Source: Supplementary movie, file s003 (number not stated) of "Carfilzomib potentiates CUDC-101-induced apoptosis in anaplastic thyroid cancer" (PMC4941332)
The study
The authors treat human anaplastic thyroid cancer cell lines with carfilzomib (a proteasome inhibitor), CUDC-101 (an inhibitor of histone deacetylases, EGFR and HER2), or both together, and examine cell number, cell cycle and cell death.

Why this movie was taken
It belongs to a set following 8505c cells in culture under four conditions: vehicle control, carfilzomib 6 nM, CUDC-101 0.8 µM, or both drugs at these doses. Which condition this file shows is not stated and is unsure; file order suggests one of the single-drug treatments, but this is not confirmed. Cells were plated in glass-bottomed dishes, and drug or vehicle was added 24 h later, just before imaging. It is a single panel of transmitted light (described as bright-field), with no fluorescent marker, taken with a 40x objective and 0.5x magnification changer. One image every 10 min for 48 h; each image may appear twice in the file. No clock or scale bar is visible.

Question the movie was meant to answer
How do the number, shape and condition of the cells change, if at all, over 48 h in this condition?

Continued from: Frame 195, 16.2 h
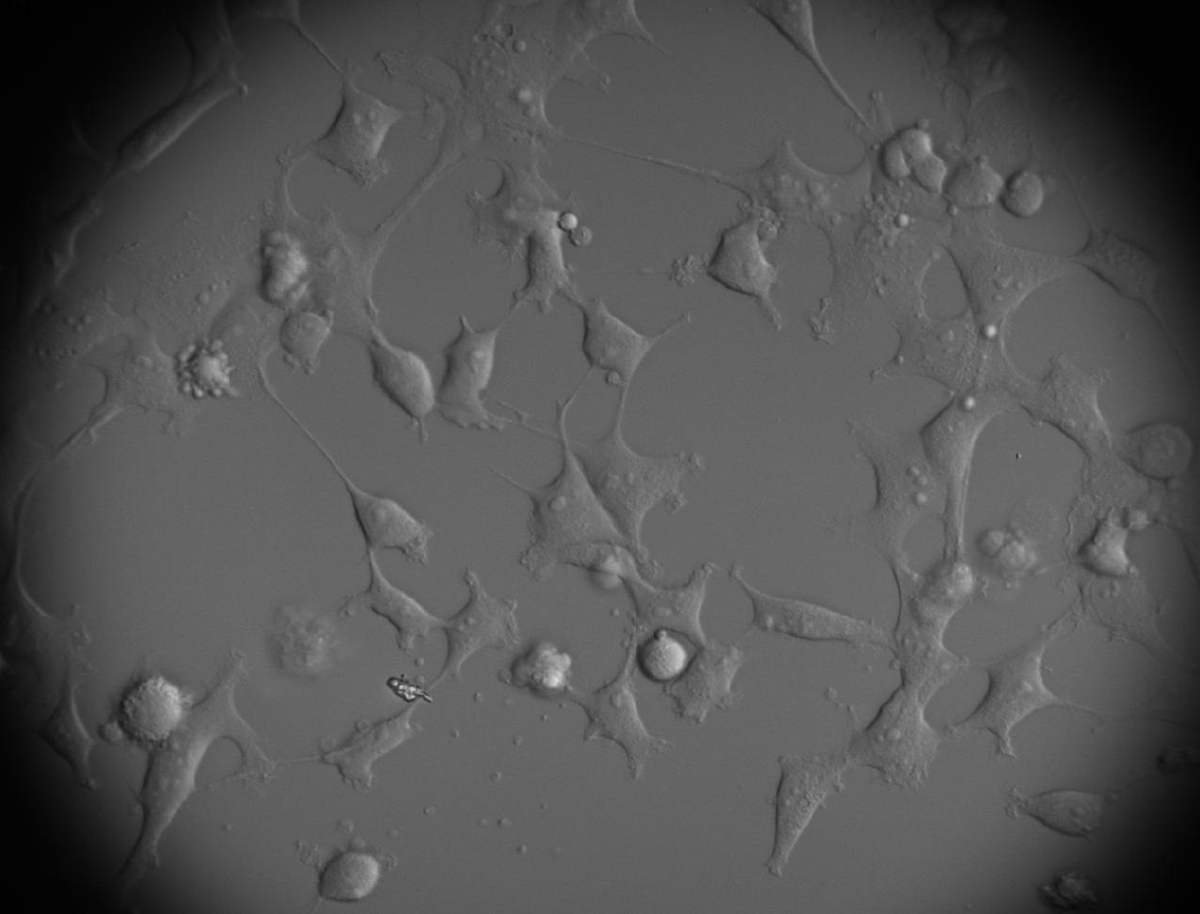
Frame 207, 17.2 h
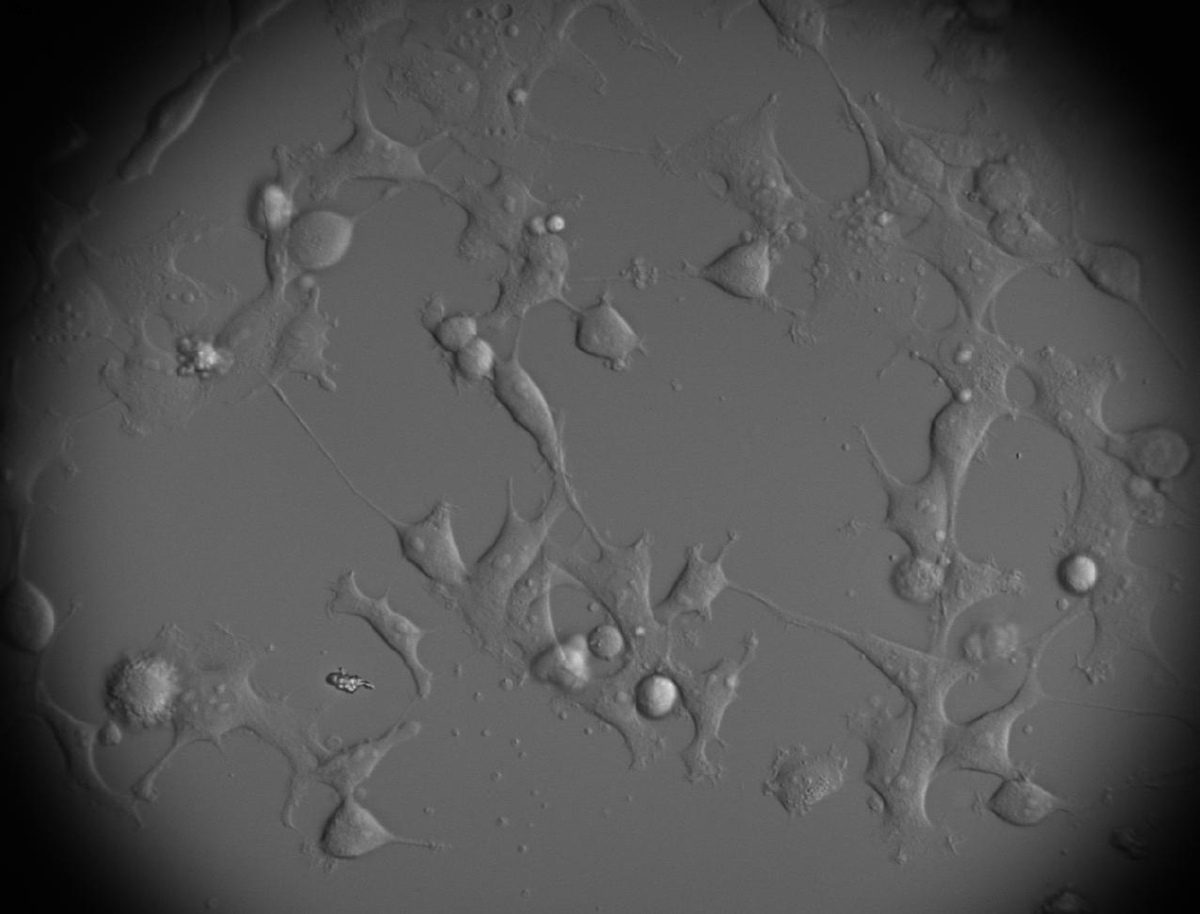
The culture is still dividing quickly in places while other cells round up without splitting. In mid-field a single smooth sphere appeared by 16.4 h, probably the spindle there detaching its edges for mitosis. It was two bodies by 16.9 h and a touching pair with ruffled margins by 17.2 h, which fits anaphase and cytokinesis within about half an hour. Any block on mitotic exit is therefore not uniform across the population.

The three-lobed upper-right cell has flattened, favouring division or transient blebbing over death; its number of daughters is unresolved. Its neighbour's two daughters are still touching but spreading. The lower-left sphere respread into a teardrop without a visible split, so its rounding was probably not a completed mitosis. The bleb-studded cell beside it is unchanged. At upper left another attached cell had rounded by 16.5 h and remains a smooth sphere.

The left-hand knobbly body condensed further, strengthening the case for apoptosis. The compact right-hand cell became a small smooth sphere by 16.6 h, of uncertain fate. Mid-field cells crawled together into a tighter, tethered cluster, so motility and contact formation persist.

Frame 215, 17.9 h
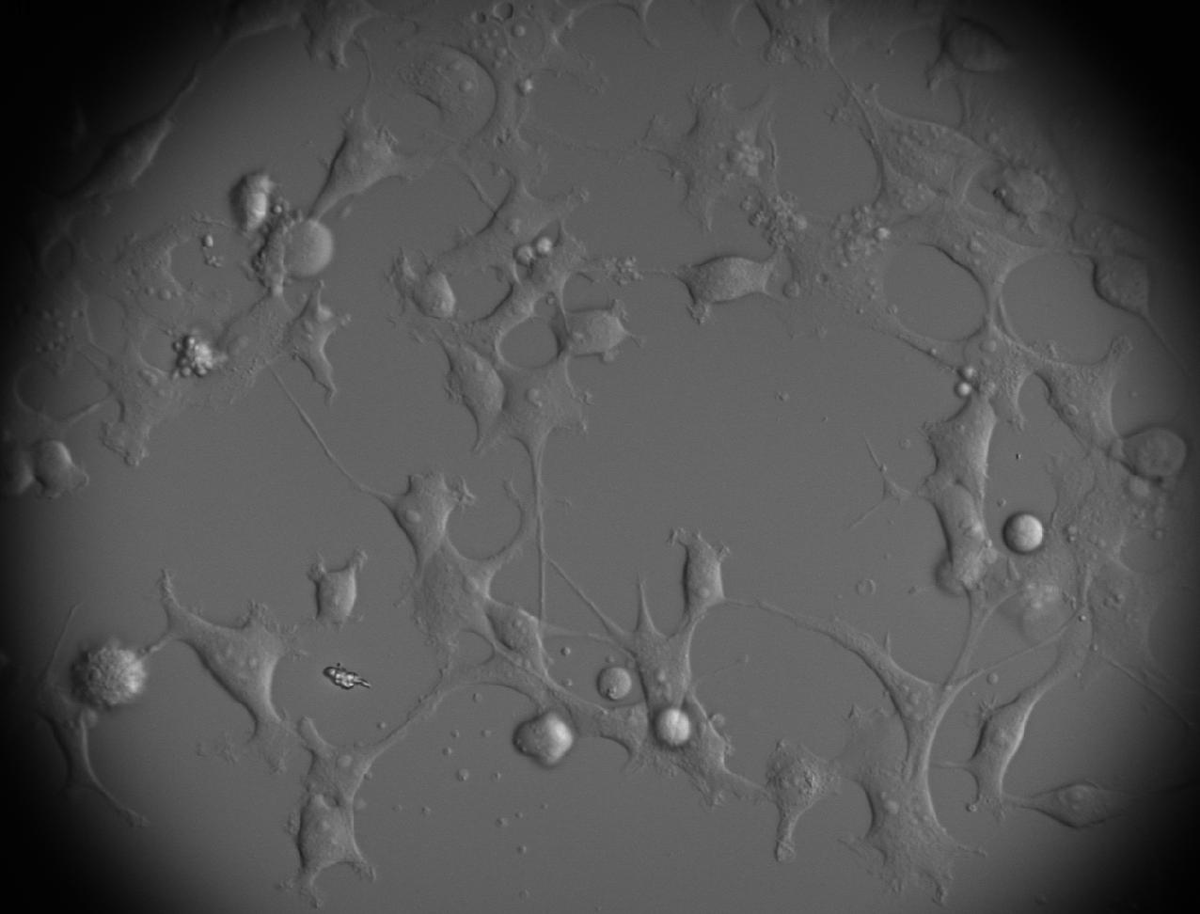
The latest daughters are re-establishing adhesion, which completes the mid-field division: the touching pair loosened by 17.5 h and is now two separate, spreading cells with ruffled margins. At the left edge a sphere was single until about 17.6 h and two-lobed minutes later; it is now an adjacent pair, so anaphase probably succeeded there too.

Rounding again proves a poor sign of mitosis. The isolated lower-left spindle pulled in its tail, became a ball at 17.6 h and had ruffled out again within 10 minutes without splitting, as a detach-and-reattach step of actomyosin crawling would do. The teardrop cell below has also respread.

Beside the smooth upper-left sphere, the narrow cell has given way to a cluster of small blebs, and fragments lie nearby, so it is probably dying. The small right-hand sphere shifted sideways undivided, suggesting weak adhesion. The bleb-studded cell also remains undivided, while its broad neighbour has pulled away on a tether.

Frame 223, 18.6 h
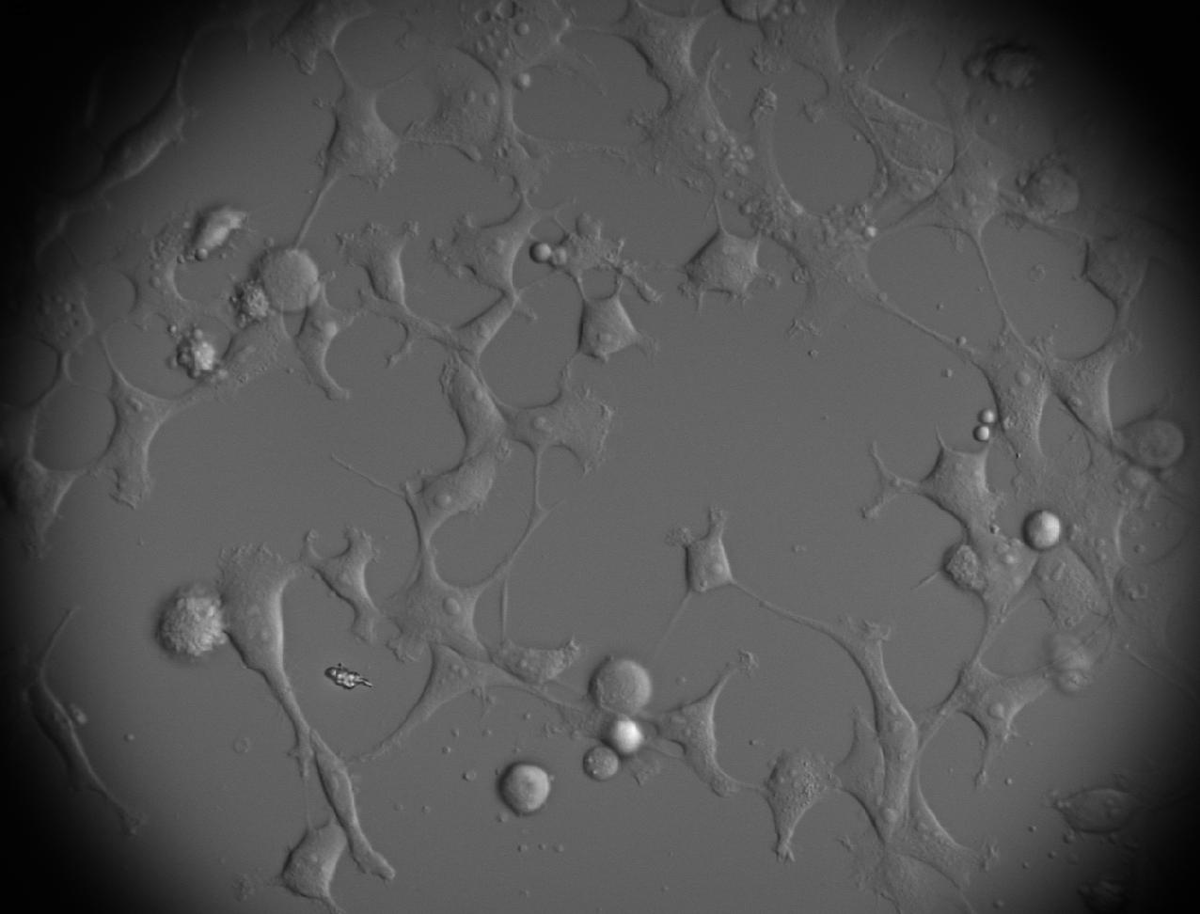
The culture is still sending cells into rounding, with no clear new division in this interval. A star-shaped cell at lower centre pulled in its spread body between 18.0 and 18.1 h, became a large smooth sphere and has stayed single, still joined to its neighbour by a thin fibre. Loss of focal adhesions and cortical actomyosin tension, as in mitotic entry, would do this, but it has had only half an hour to show a split.

Adhesion elsewhere is failing. The bulky round cell beside it came free of its neighbours by 18.1 h, turned lobed, and smoothed into an isolated sphere by 18.6 h; contractility could explain this, so division or death is unproven. A small round body nearby keeps changing place, so it is barely attached.

The bleb-studded cell jumped back against its broad neighbour at about 18.5 h, probably hauled by their tether. At the left edge the presumed daughters have flattened, while mid-field cells crawled upward into a linked chain.

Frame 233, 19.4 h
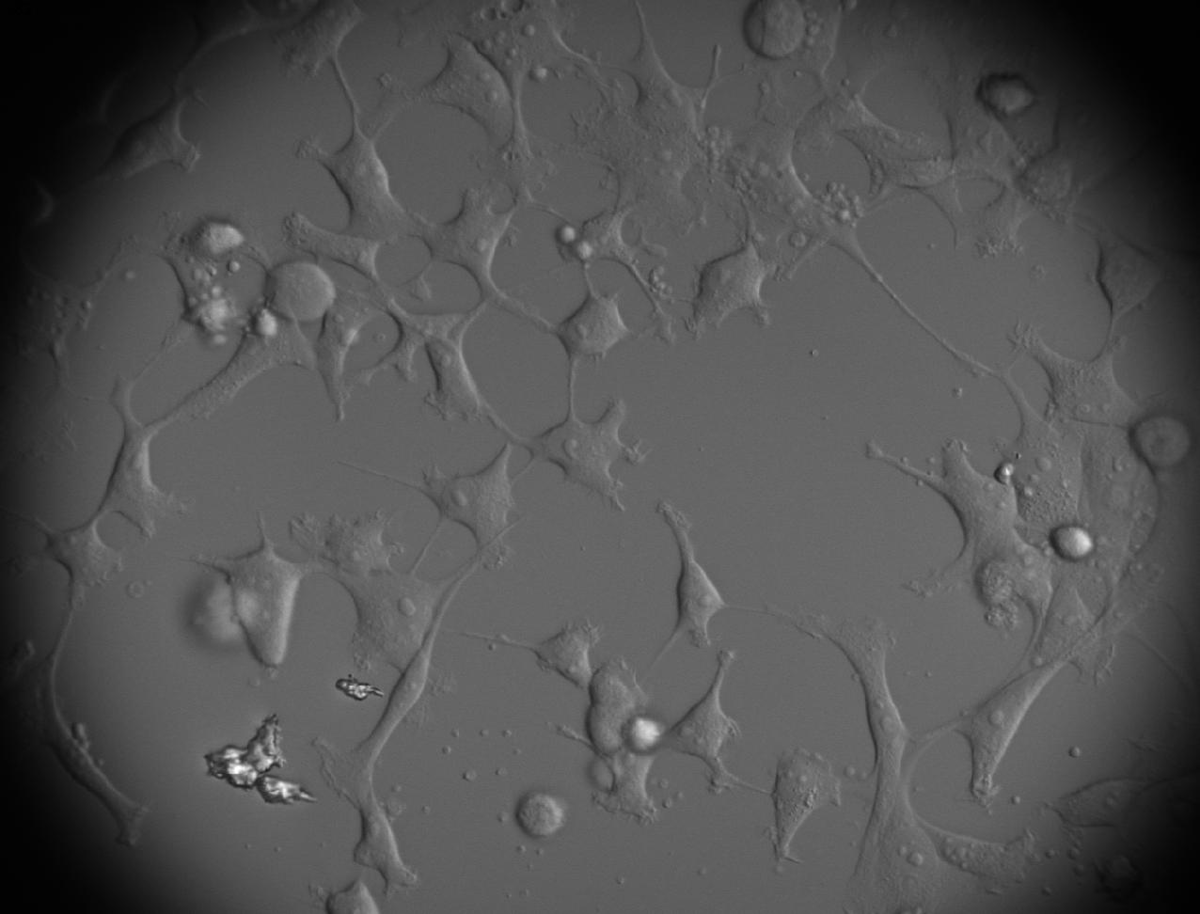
At least one rounded cell is probably completing mitosis, while tension is breaking links between others. The large lower-central sphere stayed smooth until 18.8 h, became lobed at 19.0 h, blebbed heavily by 19.1 h, then smoothed into an elongated two-lobed body. That recovery argues against apoptosis and fits cytokinesis, in which cortical contractility often causes brief blebbing, about an hour after rounding. Two separate daughters are not yet clear. The isolated sphere below it bulged at 19.0 h, then became smaller and rougher without splitting, so its fate is open.

At lower left, the broad cell's long tail released by 19.2 h and its body drew into a thick wedge, as actomyosin pull would do once an adhesion fails. Its bleb-studded partner, still undivided, is now out of focus and has probably lifted from the glass.

At upper left, the knobbly body joined the bleb cluster, now scattered fragments, supporting death; the adjacent smooth sphere persists undivided. The jagged refractile clump drifted in and is not a dying cell here.

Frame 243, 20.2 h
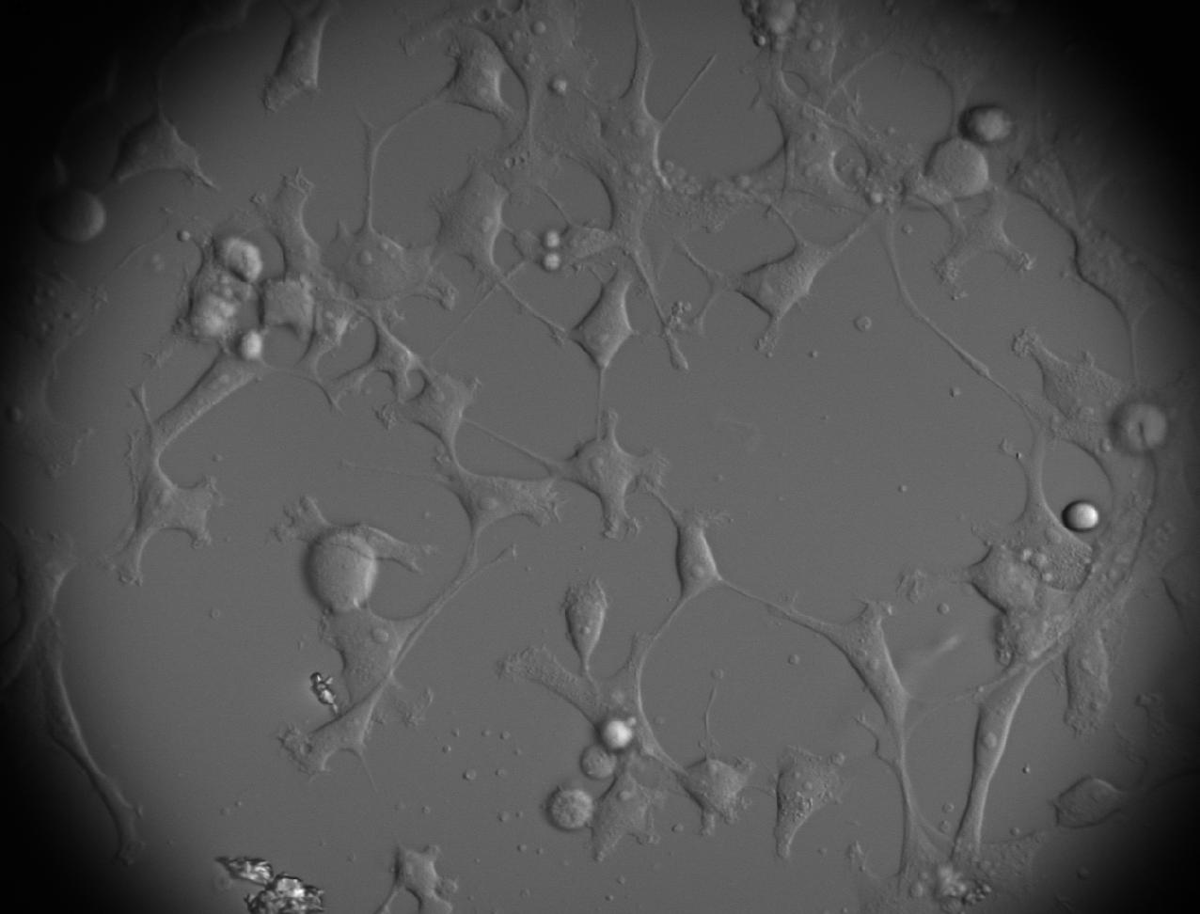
More cells are withdrawing from the glass into rounding, while others regain traction. The lower-left wedge became a large smooth sphere within about 10 minutes, so its tail release was probably part of rounding, perhaps for mitosis; it is still undivided at 20.2 h. Its out-of-focus partner is no longer evident and may have floated off. At upper right another smooth sphere appeared by 20.0 h, and the right-edge sphere now shows a line across it, possibly a metaphase plate or early furrow.

At lower centre the two-lobed body spread from 19.7 h, and two ruffled, elongated cells now crawl outward. The neighbouring star cell had rounded there and could be one of them, so my cytokinesis reading remains unproven.

The long-lived upper-left sphere abruptly became squarish at 20.2 h, either dividing or respreading. The top sphere has begun to bleb, and a bleb cluster marks the lower-right edge; death is possible in both. The right-hand star cell pulled in its long arm, consistent with continued contractility.

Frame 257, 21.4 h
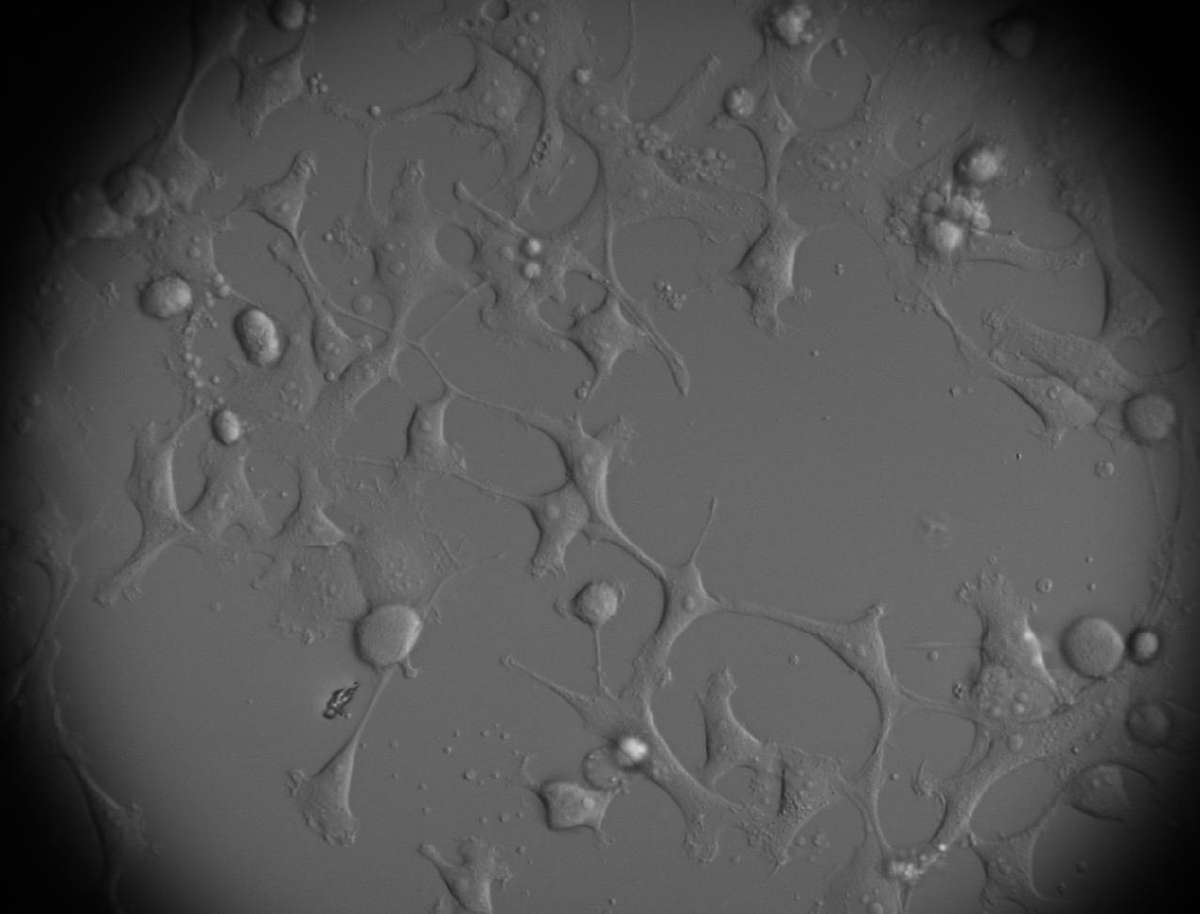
Rounded cells are recovering adhesion, at least one by completing division, while neighbours enter the same state. The lower-left sphere lost its smooth outline at 20.6 h, broke into lobes including a separate round body at 20.7 h, and by 21.0–21.2 h was two flat, domed cells meeting along a sharp boundary. This fits mitotic exit and cytokinesis about an hour after rounding. The spindle below it then drew in and rounded by 21.2 h.

The long-lived upper-left sphere also flattened widely without a visible division. Simple reattachment or mitotic slippage, exit without chromosome segregation, could explain that. Beside it, the compact bodies separated among strings of fragments, consistent with continuing death. The isolated lower-central sphere respread into an angular cell, so its roughening was not death.

The upper-right sphere stayed smooth until 21.2 h, then formed a large cluster of blebs; apoptosis or violent cytokinesis remains possible. The right-edge sphere is still single, so its line did not mark a furrow that completed. Mid-field cells continue crawling into a tethered chain.

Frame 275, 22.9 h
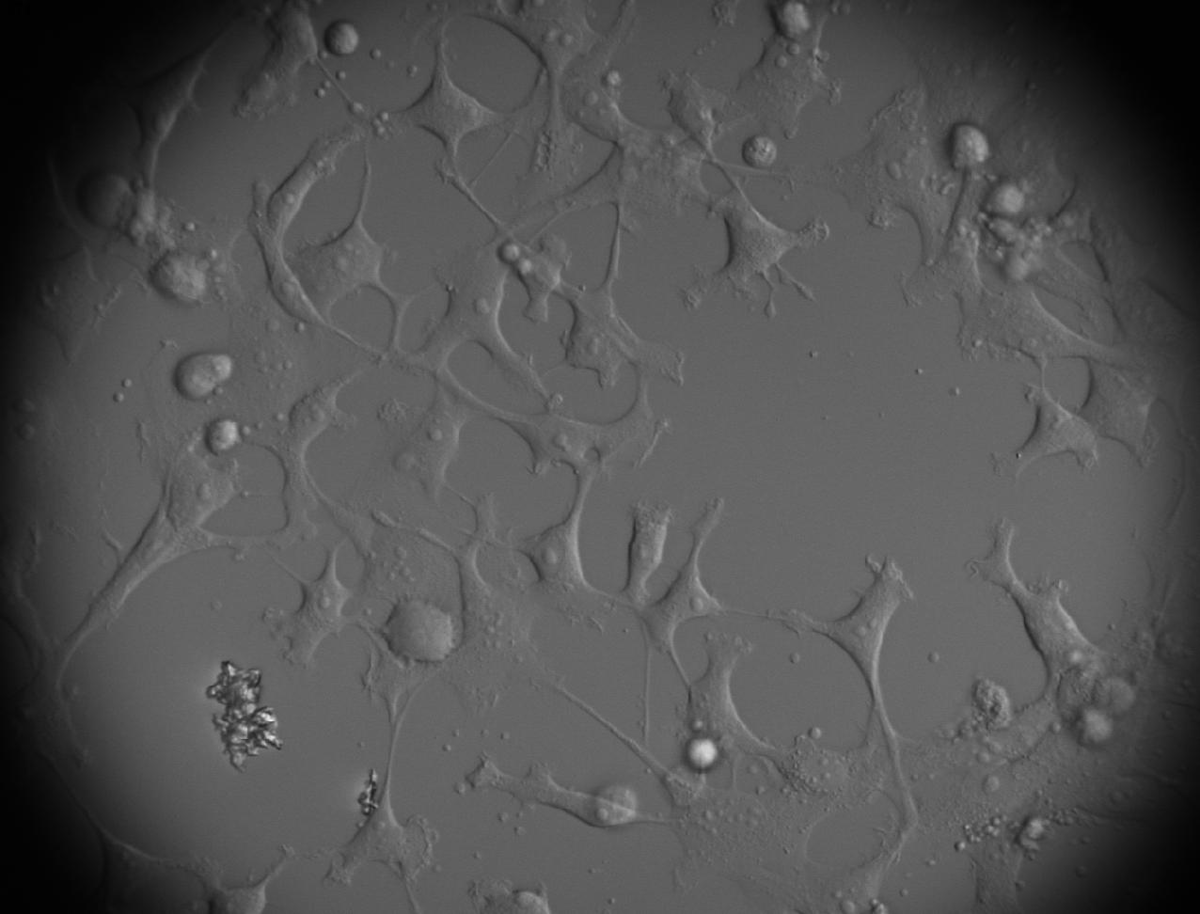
Rounded cells are again mostly reattaching rather than clearly dividing. The lower-left sphere, formed from the spindle, stayed single, showed a nucleus-like outline by 22.4 h and is now a ruffled dome. Rounding without mitosis, or slippage from it, would fit. The upper of the two large right-hand spheres flattened by about 22.4 h and is probably the new spread cell there. The lower one was whole until 22.2 h, then broke into lobes; it is now a cluster of round bodies, so division or early death is possible.

The upper-right blebbing cell has stayed a crumpled cluster for over an hour and a half without spreading, which favours apoptosis over transient cytokinetic blebbing. A knobbly round body also drifted freely across the central gap from 21.9 to 22.4 h, so at least one cell or remnant has lost adhesion.

Attached cells remain motile: the small stalked cell has apparently respread and joined the central chain.

